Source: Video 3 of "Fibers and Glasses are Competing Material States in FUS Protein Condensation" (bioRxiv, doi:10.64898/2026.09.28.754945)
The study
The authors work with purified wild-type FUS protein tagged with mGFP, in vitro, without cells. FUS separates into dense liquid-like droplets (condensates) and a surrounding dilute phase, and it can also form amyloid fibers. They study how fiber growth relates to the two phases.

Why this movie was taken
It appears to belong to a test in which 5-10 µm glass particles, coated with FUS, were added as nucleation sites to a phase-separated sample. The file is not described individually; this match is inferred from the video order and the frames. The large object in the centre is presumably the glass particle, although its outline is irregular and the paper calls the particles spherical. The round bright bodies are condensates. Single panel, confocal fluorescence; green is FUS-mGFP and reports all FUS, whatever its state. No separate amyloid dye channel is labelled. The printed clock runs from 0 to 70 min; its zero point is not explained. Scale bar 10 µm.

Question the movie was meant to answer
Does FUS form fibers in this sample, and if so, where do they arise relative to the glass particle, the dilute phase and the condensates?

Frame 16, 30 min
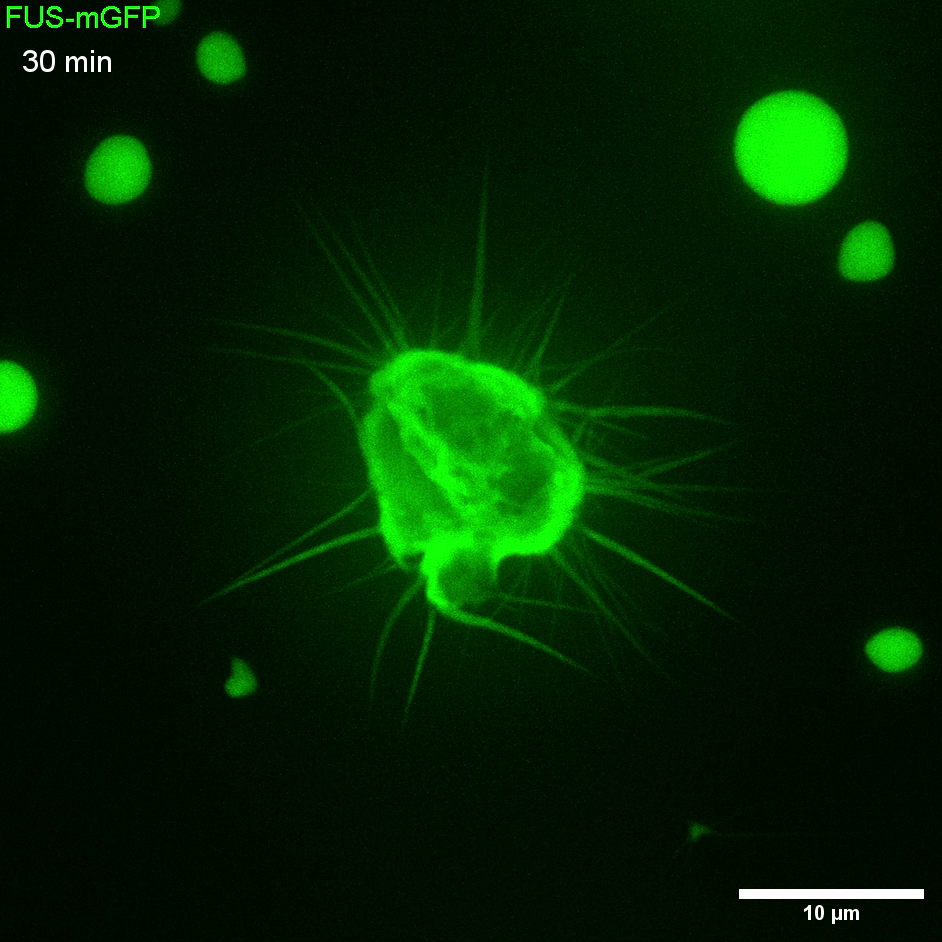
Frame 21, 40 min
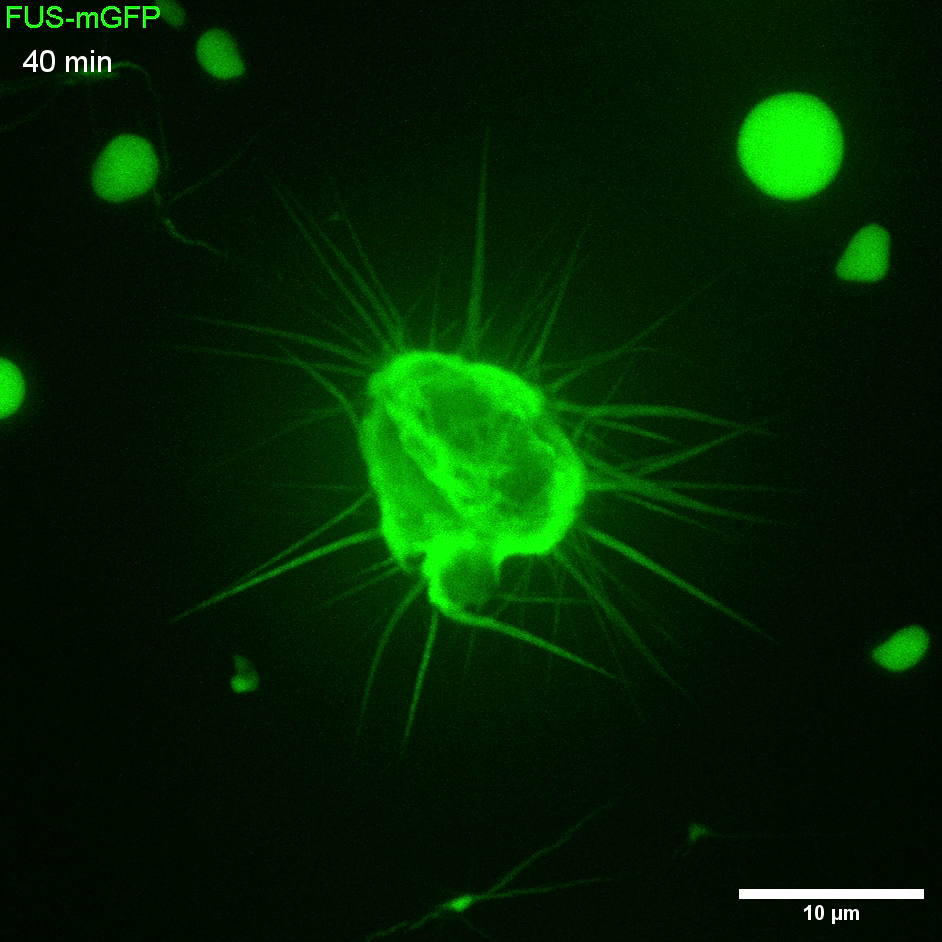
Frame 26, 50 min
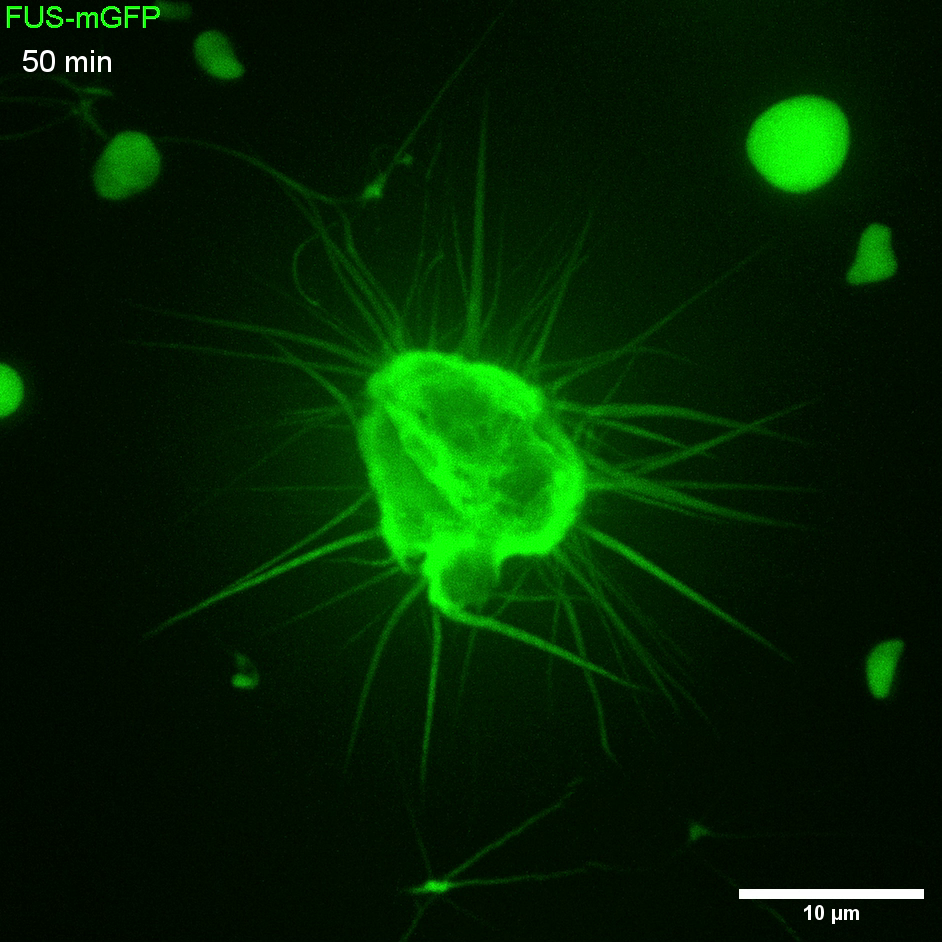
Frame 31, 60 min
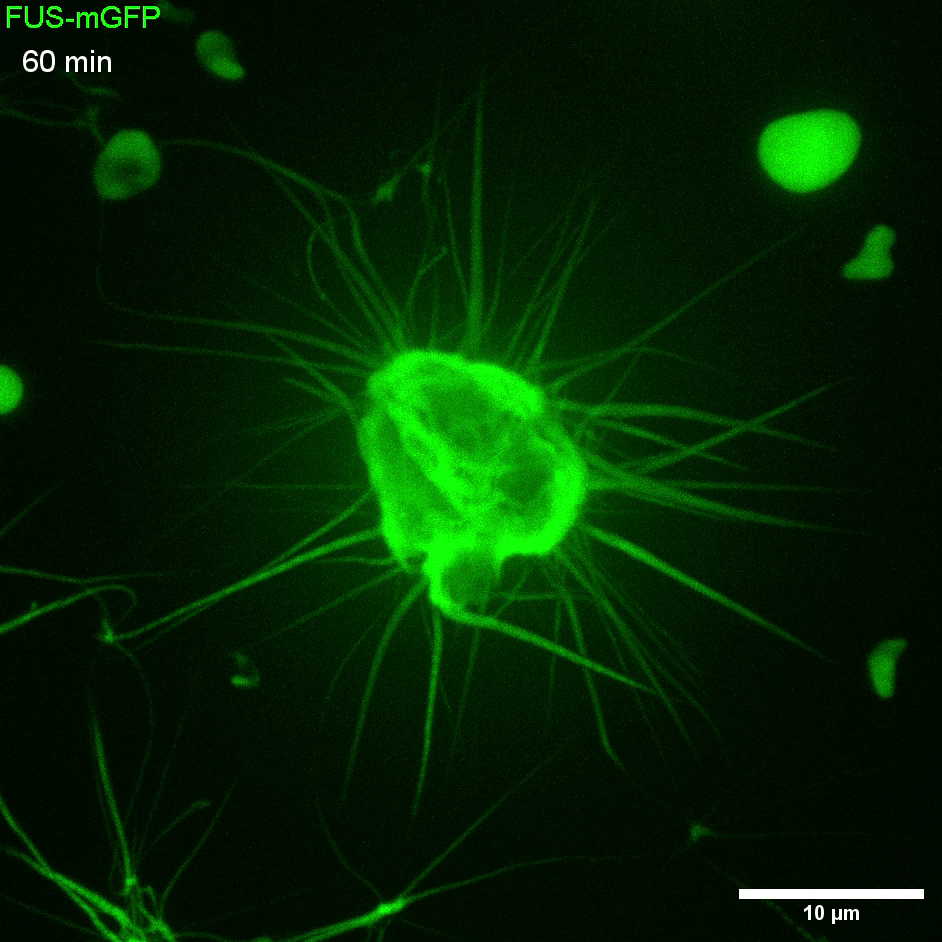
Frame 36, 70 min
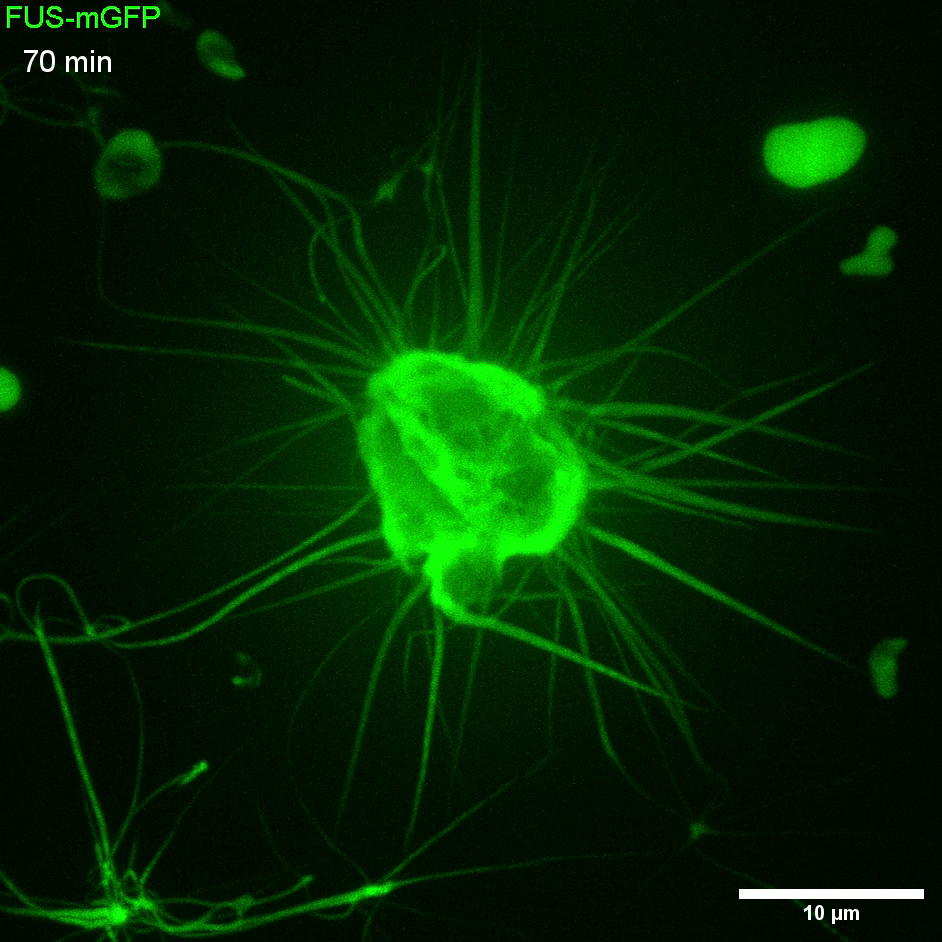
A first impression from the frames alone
The largest condensate stays round through much of its shrinkage, then thins along one axis only. Frames: it shrinks while round from about 7.0 to 5.7 µm by 40 min. Afterwards its long width stays near 5.5 µm while the other falls to about 3.8 µm, and the flat face becomes slightly concave. Knowledge: surface tension should restore a sphere; drying colloidal drops buckle when a skin of fixed area encloses a shrinking volume. Inference: this condensate switches from free dissolution to dissolution under a constraint between about 40 and 50 min, as if a skin set or fibers pinned its ends. The flattened face is away from the visible particle fibers, which argues against simple one-sided drainage toward them.

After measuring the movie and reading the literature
Shrinking protein droplets keep length but lose width
While protein fibers grow around them, five of six shrinking FUS droplets in one movie stop getting shorter but keep getting thinner, the largest one last; the cause is untested, and fibers holding their shape is the likeliest guess.

What decides the cause is missing: this movie has no amyloid channel, no z-stack and no mechanical test. What follows about fibers is inference.

A dissolving liquid droplet should stay round, because surface tension repairs dents. The largest FUS condensate does so for 40 minutes, going from 7.0 to about 5.7 µm. Then its length stays at 5.8-5.45 µm while its width falls from 5.6 to 3.5 µm. The elongation survives every threshold tried. With eight distinct time points, the switch is placed only between 40 and 50 min.

Framing this as a property of the largest condensate is too narrow. Six of six measured condensates lose roundness, the five smaller at 20-30 min, and five of six keep a nearly constant length for several time points while thinning. The largest is the last. This is one field in one movie.

The dye-labeled movies give a comparison. Nine of ten dye-negative condensates in Movie 6 stay round after losing 30-39% of their diameter, more than the 14-26% at which those here deform. Shrinkage alone is thus not enough. One condensate here touches fibers and ends as a bright rim around a dim interior. I infer that fibers on or in the droplets hold them open along one direction (about 50%). Evidence against: a dye-positive shell in Movie 1 leaves its droplet near round to 100 min; the Movie 6 positive track may include a merger; some dye-negative bodies deform late, which keeps fiber-free glassy aging alive (about 25%); and no fiber is seen on the largest droplet.

Two parts of the original interpretation weaken. A fixed-area skin is not supported: perimeter drops 18%, and estimated area follows volume to the two-thirds power within about 5% under two ellipsoid assumptions, although hidden folds cannot be excluded. And the flat face is not cleanly opposite the particle: the short axis is 57 degrees off that line, the droplet slides while thinning, and a fiber approaches its other side.

The source paper prints the first and last frames (Fig. 2b) without comment on the shapes. It reports a fibrous shell and crumpled forms on seeded condensates and excludes deformed ones from radius fits. A solid crust on aging FUS droplets is also published (PMC11288893). I regard this as a new case of a known kind; what remains is the one-axis arrest and its earlier onset in smaller droplets.

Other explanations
1. Glassy aging or glassy skin without fibers, about 0.25. For: the paper reports in-situ glassy aging; an apparently dye-negative body in Movie 5 is crumpled at 720 min, the Movie 2 neighbor is irregular at 740 min, two dye-negative ones in Movie 7 end at 1.41 and 1.46 (possibly contact doublets). Against: all late, after hours; here all six change by 50 min, and in Movie 6 (24 h aged) 9 of 10 stay round. The aging time before this movie's zero is unknown, which weakens that comparison.
2. Pinning or pushing by out-of-focus fibers, or adhesion to the coverslip, about 0.2. For: the droplet slides 1.1-1.3 µm as it thins; a fiber approaches its lower side. Against: no contact seen at 40-50 min; six separated droplets change.
3. One-sided drainage toward the particle, under 0.05: a liquid would round up; short-axis angles to the radial line scatter from under 10 to near 90 degrees.
4. Tilt or focus change as sole cause, under 0.05: a sphere is round in any plane. It can alter lengths afterwards (the right-edge droplet reorients at 40-50 min).
5. Saturation or threshold: rejected for the shape change.

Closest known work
Nearest: source preprint (opened), fibrous shell and crumpled shapes on seeded FUS condensates. Left as new: near-constant length with falling width in condensates around a bead, earlier in the smaller ones.
PMC11288893 (passages opened): solid beta-sheet crust on aging FUS droplets, collapsing on microaspiration; same protein, but days to months, no one-axis dissolution in the passages read.
PMC10533390 (passages opened): amyloid rim, then starbursts, on hnRNPA1 low-complexity-domain condensates; different protein, no shape-arrest measurement in the passages read.
PMC11892344 (abstract only): evaporating drop with graphene oxide retracts isotropically, then buckles, then shrinks at constant shell shape; same sequence, different material.
PMC13039813, PMC11009352 (abstracts only): actin filaments and droplet shape; mechanical analog.

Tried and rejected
A check boxes for the five smaller droplets were misplaced and cut them; discarded and replaced by a check. Failed or merged tracks of a check discarded. A check tracks on printed labels ignored; its dye-positive tracks in Movie 7 are mostly droplets stuck to seed clumps and are not used as clean cases. The a check summary for Movie 5 was cut by the output limit (it shows 1 of 8 dye-negative tracks above 1.2, identity lost) and those for Movies 6-7 were lost. Fixed-area skin and drainage were tested and not supported. Movie 4 not opened (limit of five).

